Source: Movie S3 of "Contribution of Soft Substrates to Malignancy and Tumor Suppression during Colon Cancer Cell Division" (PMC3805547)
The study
The authors place human SW480 colon cancer cells on thin polyelectrolyte multilayer films of different stiffness, or on glass, and test how substrate stiffness affects cell division. The films are a poly-L-lysine/hyaluronic acid base with zero, one or two capping layer pairs of PSS/PAH, called E0, E20 and E50 after their apparent elastic modulus in kPa.

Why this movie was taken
It is one of a set comparing the substrates; according to its caption this one is on E20 (one capping pair, about 20 kPa). Cells were stained with Hoechst (DNA), mitotic cells were collected by mechanical shake-off, replated on the film and imaged live with a 40x objective. Two panels show the same field: left appears to be phase contrast, right Hoechst fluorescence in grey (panels are not labelled). One image every 5 min for about 2 h 30; the printed clock is in hours:minutes. No scale bar is visible in the frames.

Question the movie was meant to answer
What happens to a mitotic SW480 cell and its DNA over time after seeding on this substrate?

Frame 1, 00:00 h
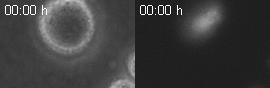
The SW480 cell is in mitosis: it is rounded up, and its chromosomes are gathered into one compact, elongated mass crossing the middle of the cell, with no Hoechst-stained nucleus filling the interior. That fits a metaphase or late prometaphase plate seen roughly edge-on, although the DNA is blurred, probably because it sits above the focal plane in a tall cell, so alignment of individual chromosomes cannot be judged.

In mitotic cells generally, a contractile actomyosin cortex and osmotic pressure drive rounding while most focal adhesions are dismantled. The spindle captures sister kinetochores, and once all are attached the checkpoint releases APC/C, cohesin is cleaved and the sisters separate. An actomyosin ring then cleaves the cell between the two DNA sets, and the daughters normally respread. SW480 cells are aneuploid and chromosomally unstable, so segregation errors are possible even on favourable surfaces.

Shake-off has removed whatever attachments remained, so this cell must build new contacts on the 20 kPa film as it divides. The experiment asks whether that support allows proper spindle orientation, chromosome segregation and cytokinesis. For now the smooth, circular outline shows no spreading and no furrow, and the DNA is still a single mass, so anaphase has not visibly begun.

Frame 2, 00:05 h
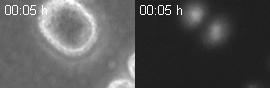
The cell has entered anaphase and pulled its chromosomes apart within five minutes. The single Hoechst-stained plate is now two compact masses, separated at right angles to the old plate. That confirms the metaphase reading of the first note and means the spindle lies roughly parallel to the film.

The checkpoint must have been satisfied and cohesin cleaved, with shortening kinetochore fibres drawing the sisters poleward. The cell body has also lengthened along the same axis from its circular outline, which fits anaphase B, when the midzone slides apart and the poles separate while the cortex yields at the ends.

The two DNA sets look broadly similar in size, with no obvious bridge or laggard between them, although blur could hide a thin strand or a single chromosome. No furrow indents the equator yet. RhoA is probably being activated there by midzone signals, but the ring has not visibly constricted. The cell still shows no spreading on the film.

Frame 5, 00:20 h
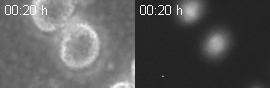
The cell has completed most of cytokinesis. Within five minutes of the last frame, the equator pinched in to leave two rounded daughters joined at a narrow contact, each with one DNA mass. An actomyosin ring guided by the midzone probably drove this. The DNA sets also moved apart mainly in that first step, then held nearly the same spacing, as expected once anaphase B ends.

Each mass then changed from a compact, elongated shape to a broader, rounder one. This fits telophase, with chromosomes decondensing as nuclear envelopes reform, though a focus shift could add to the softening. No DNA bridge is visible.

The fully visible daughter briefly pushed out a pale lobe near the cleavage site, then rounded again by 00:20. This could be a bleb from a weakened cortex or a first attempt at spreading. Pale material remains between the daughters, so a midbody bridge may persist and abscission cannot be judged. Both daughters still look largely rounded, without sustained spreading on the film.

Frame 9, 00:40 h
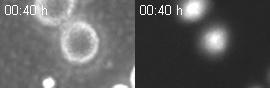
The two daughters have paused in a rounded state after cleavage, each keeping a single DNA mass, with no sign of the furrow reopening or the DNA sets merging. The fully visible daughter stays almost circular, with no flattened edge or lamellipodium. A pale cap shows again on its sister-facing side at 00:25 and has largely gone by 00:30, when the outlines sharpen. The earlier lobe may therefore have been repeated blebbing near the cleavage site or out-of-focus membrane there, but it was not the start of lasting spreading.

Cortical tension probably still outweighs adhesion: integrin contacts with the film may be too few or too weak to anchor the actin protrusions that normally flatten new daughters. About 35 minutes after anaphase onset is still early to call this a failure to spread.

Both DNA masses brighten and tighten together at 00:30 as the cell outlines sharpen, so refocusing is more likely than recondensation; it also means defocus contributed to the earlier softening. Their compact, rounded form fits reforming nuclei, which now lie roughly a tenth closer together than at 00:20. Pale material still links the daughters, but abscission cannot be resolved.

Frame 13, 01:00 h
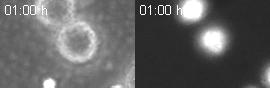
The two daughters are still held in the rounded, post-cleavage state. The fully visible one keeps nearly the same diameter and a complete circular rim, with no lasting lamellipodium or flattened edge about an hour into the movie. Cortical tension probably still outweighs adhesion to the film. The rim becomes paler and less crisp, which could mean slight flattening, but a focus change would look the same without a wider footprint.

Hoechst signal rises steadily in both daughters, and the nuclei look broader. Genome replication is an unlikely cause, since cells this soon after mitosis should be in G1. The background rises slowly too, so continued dye uptake or a gradual change in exposure is likelier. Neighbouring cells are a poor reference: one at the field edge loses its smooth bright rim and turns grainy between 00:40 and 01:00 while its nucleus brightens sharply, which could be flattening or loss of membrane integrity. Nuclear swelling as chromatin decondenses would fit in the daughters, but saturation also enlarges the bright area, so it cannot be measured here.

The nuclei hold their spacing and remain one per daughter, so the separation is stable so far. The daughters still touch, leaving abscission unresolved.

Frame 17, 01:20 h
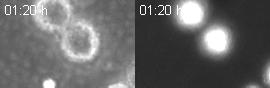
The daughters remain rounded, but the pair now pivots slowly. Over twenty minutes the line joining their nuclei turns by roughly 10 degrees, mostly by 01:15, while the nuclei hold nearly the same spacing and a nearby particle stays put, so stage drift is not the cause. Turning without separating suggests that the daughters hold each other better than they hold the film. A persistent midbody, cell-cell adhesion or simple contact could link them, so abscission stays unresolved. The motion could be passive rocking or weak cortical activity; neither cell shows a leading edge that would indicate crawling.

The fully visible daughter's outline becomes slightly oval and uneven by 01:20, without a wider footprint. Its cortex may be relaxing or deforming against its sister, but this is not spreading.

Each daughter retains one nucleus. The Hoechst signal now saturates further and hides the texture still visible at 01:00, so nuclear growth and chromatin state cannot be judged.

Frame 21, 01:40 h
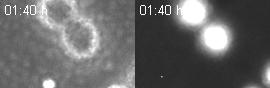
The daughters are settling more closely against each other rather than onto the film. From 01:30 the fully visible daughter becomes oval, with its long axis pointing toward its sister, and the rims that were partly separated by pale material now meet along a broader contact. The nuclei also lie slightly closer together, although the sister is cut off by the field edge. Cadherin-based adhesion could be flattening the interface, but relaxing cortices or a midbody tether would look similar, so abscission remains unresolved.

The pair's axis swings one way and then back over these frames, so the pivot noted at 01:20 was probably part of a back-and-forth rocking, which fits weak anchorage to the film.

The daughter's halo thins and its interior looks broader, which suggests slight flattening or refocusing. Its outer footprint barely grows and no lamellipodium forms, so spreading is not established at about 95 minutes after anaphase onset. Each daughter still keeps a single nucleus, but saturated Hoechst signal makes apparent nuclear enlargement unreliable.

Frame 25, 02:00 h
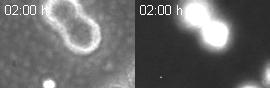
The two daughters are losing their separation and drawing together, so cytokinesis may be reversing. Between 01:40 and 01:50 the notches flanking the contact become a broad waist, about two-thirds as wide as the daughter, and one continuous halo surrounds both bodies with no clear rim visible between them. The nuclei approach over the same period and go on approaching, their spacing falling by roughly a sixth in twenty minutes, until their Hoechst signals join at 02:00.

If abscission never finished, the remaining intercellular bridge could have reopened, leaving one binucleate cell whose cortical tension is drawing the two lobes together. Poor anchorage to the film may contribute: human fibroblasts replated in mitosis on soft gels often form a bridge and then regress to binucleate cells [PMC4571092], although cancer cells may depend less on adhesion. Approach alone does not show regression, since HeLa daughters move toward each other and relax their bridge shortly before abscission [PMC9730121]. Strong cell-cell adhesion could also compact two separate cells and hide their interface, though untreated SW480 cultures show membrane E-cadherin only in occasional patches [PMC7561197]. No membrane marker distinguishes these here.

Joined Hoechst signal does not show nuclear fusion, because saturated glow can bridge neighbouring nuclei. The 01:00 note called the separation stable so far; that no longer holds. The outer margins remain rounded, without spreading.

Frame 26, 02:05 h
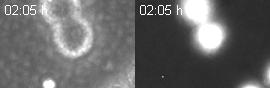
The pair has swung again rather than continuing to merge. Within five minutes the line joining the nuclei turns by roughly 15 degrees, while the nearby particle stays put. This quick pivot as a unit fits the weak anchorage to the film suggested earlier, and shows that the daughters are still mechanically coupled.

The nuclei do not move closer. The fully visible one looks rounder, and the Hoechst link between them narrows, so two distinct nuclei persist. The joined signal at 02:00 was therefore probably glow between close neighbours, which weakens any case for nuclear fusion.

The cell bodies remain broadly joined at the waist, though its notches look somewhat sharper and no clear rim crosses it. Furrow regression into a binucleate cell and tight adhesion between two cells both remain possible, but one frame shows no further regression. The halo becomes paler and grainier, which could mean slight flattening or a focus shift; without a wider footprint, it is not spreading.

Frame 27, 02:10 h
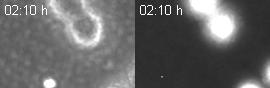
The joined daughters have now shifted bodily across the film, not just pivoted. Within five minutes the fully visible daughter and its nucleus move by roughly two-fifths of a cell diameter, mostly sideways to the line joining the lobes, and the sister's visible part moves with them. The pair also swings back by about 10 degrees, while the nearby particle and neighbouring nuclei barely shift. Anchorage to the film must be weak or quickly released. With no lamellipodium ahead of the pair, passive drift or rolling is likelier than crawling, though cortical contractions could contribute.

The visible daughter's outline is narrower, which argues against the slight flattening considered at 02:05. One continuous halo still runs around both bodies with no rim across the waist, so reopened cytokinesis and tight adhesion remain unresolved.

Two nuclei are still distinguishable, but the Hoechst link looks broad again. Its narrowing at 02:05 was therefore probably a change of focus or tilt in a moving pair, and its width says little about nuclear merging.

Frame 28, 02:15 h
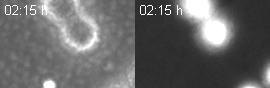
The joined daughters swing back over the film instead of moving on. The fully visible daughter and its nucleus return by roughly a quarter of a cell diameter, almost exactly against the direction of the previous shift and over about half its length, and the sister's visible part moves with them, while the nearby particle and neighbouring nuclei shift only slightly. Reversal within five minutes fits a loosely tethered body rocking on the film, perhaps pushed by movement of the medium, better than directed crawling, and the round outer margin still shows no lamellipodium. It makes weak anchorage more convincing than a single slip would, though contraction of a common cortex could contribute.

The waist keeps about the same width it has had since 02:00, with grey cytoplasm running through it and no clear rim across. The regression, if that is what this is, has therefore stalled: a reopened bridge held open by a residual constriction and two tightly adherent cells both remain possible.

The nuclei hold about the same spacing and the Hoechst link narrows again, so two separate nuclei remain and nothing indicates nuclear fusion.

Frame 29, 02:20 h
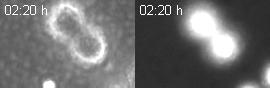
The joined daughters make their longest move yet, about half a cell diameter in five minutes, now mostly along their own long axis with the previously fully visible daughter in front, while the nearby particle and neighbouring nuclei stay almost still. Both bodies and nuclei travel together, with a pivot of about 10 degrees, so they remain firmly coupled but poorly held by the 20 kPa film. The direction differs from both earlier shifts and neither end has a lamellipodium, so passive drift or rolling still fits best.

This movement brings the whole sister into view. It is about as large as its partner, rounded and carries a single nucleus, which supports a roughly symmetric division with one DNA set on each side. It has not spread either, so the failure to flatten involves both daughters.

One halo encloses a dumbbell whose waist is about as wide as before, and grey cytoplasm appears continuous between the lobes. A reopened bridge in a binucleate cell remains slightly favoured, but tight adhesion is not excluded. The Hoechst link broadens again, yet two nuclei remain distinct at nearly the same spacing.

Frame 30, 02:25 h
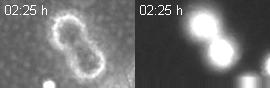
The joined daughters move again as one unit, by roughly 0.4 of a cell diameter in broadly the same direction as in the last interval, and pivot about 10 degrees back the other way, while the nearby particle stays fixed. The Hoechst panel seems to have been displaced in this frame, since neighbouring nuclei jump the opposite way. Measured against them, both nuclei travel with their cell bodies. Since 02:05 the pair has shifted in every interval, once backward, and ended less than one cell diameter from where it started. With no lamellipodium, that wandering path suggests anchorage too weak to resist drift or rolling, though a contracting cortex could still contribute.

The waist neither widens nor narrows clearly, and grey cytoplasm still runs through it with one halo around both lobes and no complete rim between them. The dumbbell has thus kept its shape for about half an hour. An incompletely reopened bridge, leaving one binucleate cell, would fit, and so would two closely adherent cells; this frame does not shift the balance.

The nuclei keep their spacing and their Hoechst link narrows, so nothing indicates nuclear fusion. Chromosome separation has therefore held for about 2 h 20, whereas physical separation of the daughters is doubtful and neither lobe has spread.

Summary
The SW480 cell segregated its chromosomes without a visible bridge or laggard, but its two daughters then failed to stay apart. At 00:00 it was rounded, with its DNA in one metaphase-like plate; by 00:05 anaphase had split the plate into two masses of similar brightness and the cell had elongated along the same axis. A furrow cleaved it by about 00:10, probably through an actomyosin ring, and the DNA masses rounded up as expected of reforming nuclei. From 00:20 to about 01:20 two rounded daughters stayed in contact, without spreading. They rocked as a pair, and from about 01:30 their contact broadened and their nuclei drew closer, until 02:00. Between 01:40 and 01:50 the notches opened into a wide waist inside one continuous halo, and the waist then kept nearly the same width. From 02:05 to 02:25 the pair shifted over the film as a unit, sideways, partly back, then onward, so anchorage was probably weak. Two nuclei remained distinct throughout. At the end the lobes formed a stable dumbbell, somewhat more likely one binucleate cell with a reopened bridge than two adherent cells. The 02:30 image repeats 02:25 and adds nothing.

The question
The movie answers this partly. The DNA divides promptly into two masses (00:00 to 00:05) that remain separate to 02:25. The cell body furrows into two apparent daughters (00:10 to 00:40), but their boundary is lost between 01:40 and 01:50, and at 02:10 and 02:25 one outline encloses two nuclei. The likelier outcome is therefore successful nuclear division followed by failed cytokinesis, without respreading. Tight adhesion between two complete daughters is not excluded, because there is no membrane marker and the Hoechst signal saturates. One cell on one film cannot show how often this happens, or that stiffness causes it: in another E20 movie of the set the daughters keep separate rims and nuclear spacing, while in an E50 movie, on a stiffer film, daughters come back together after furrowing.

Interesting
First, the waist broadened more than an hour after furrowing, which suggests an unfinished midbody rather than a furrow that never formed. Late regression after bridge formation is known in fibroblasts on soft gels [PMC4571092]. Confidence is low to moderate, because the waist stopped widening. A membrane marker with midbody labelling (CEP55 or MKLP1), or photoactivated GFP tested for passage between lobes, would separate regression from adhesion. Unstained, low-light controls would test whether Hoechst illumination contributed.

Second, neither daughter spread in about 2 h 20, although only one was fully in view before 02:20. Weak integrin engagement with the film is plausible, but daughters on glass in the same set also stay largely rounded over a similar time, so slow recovery from shake-off fits at least as well as film softness; confidence in a film effect is low. Paxillin imaging, a fibronectin coating at the same stiffness and longer recording would test this.

Third, the largest shifts came only after the waist broadened, but the other E20 pair also swings and shifts while its two rims stay separate. Movement therefore needs no shared cortex, and weak anchorage with passive drift or rolling is likelier than crawling; confidence is moderate. Tracking inert beads alongside cells, controlled flow and late myosin inhibition would test this.

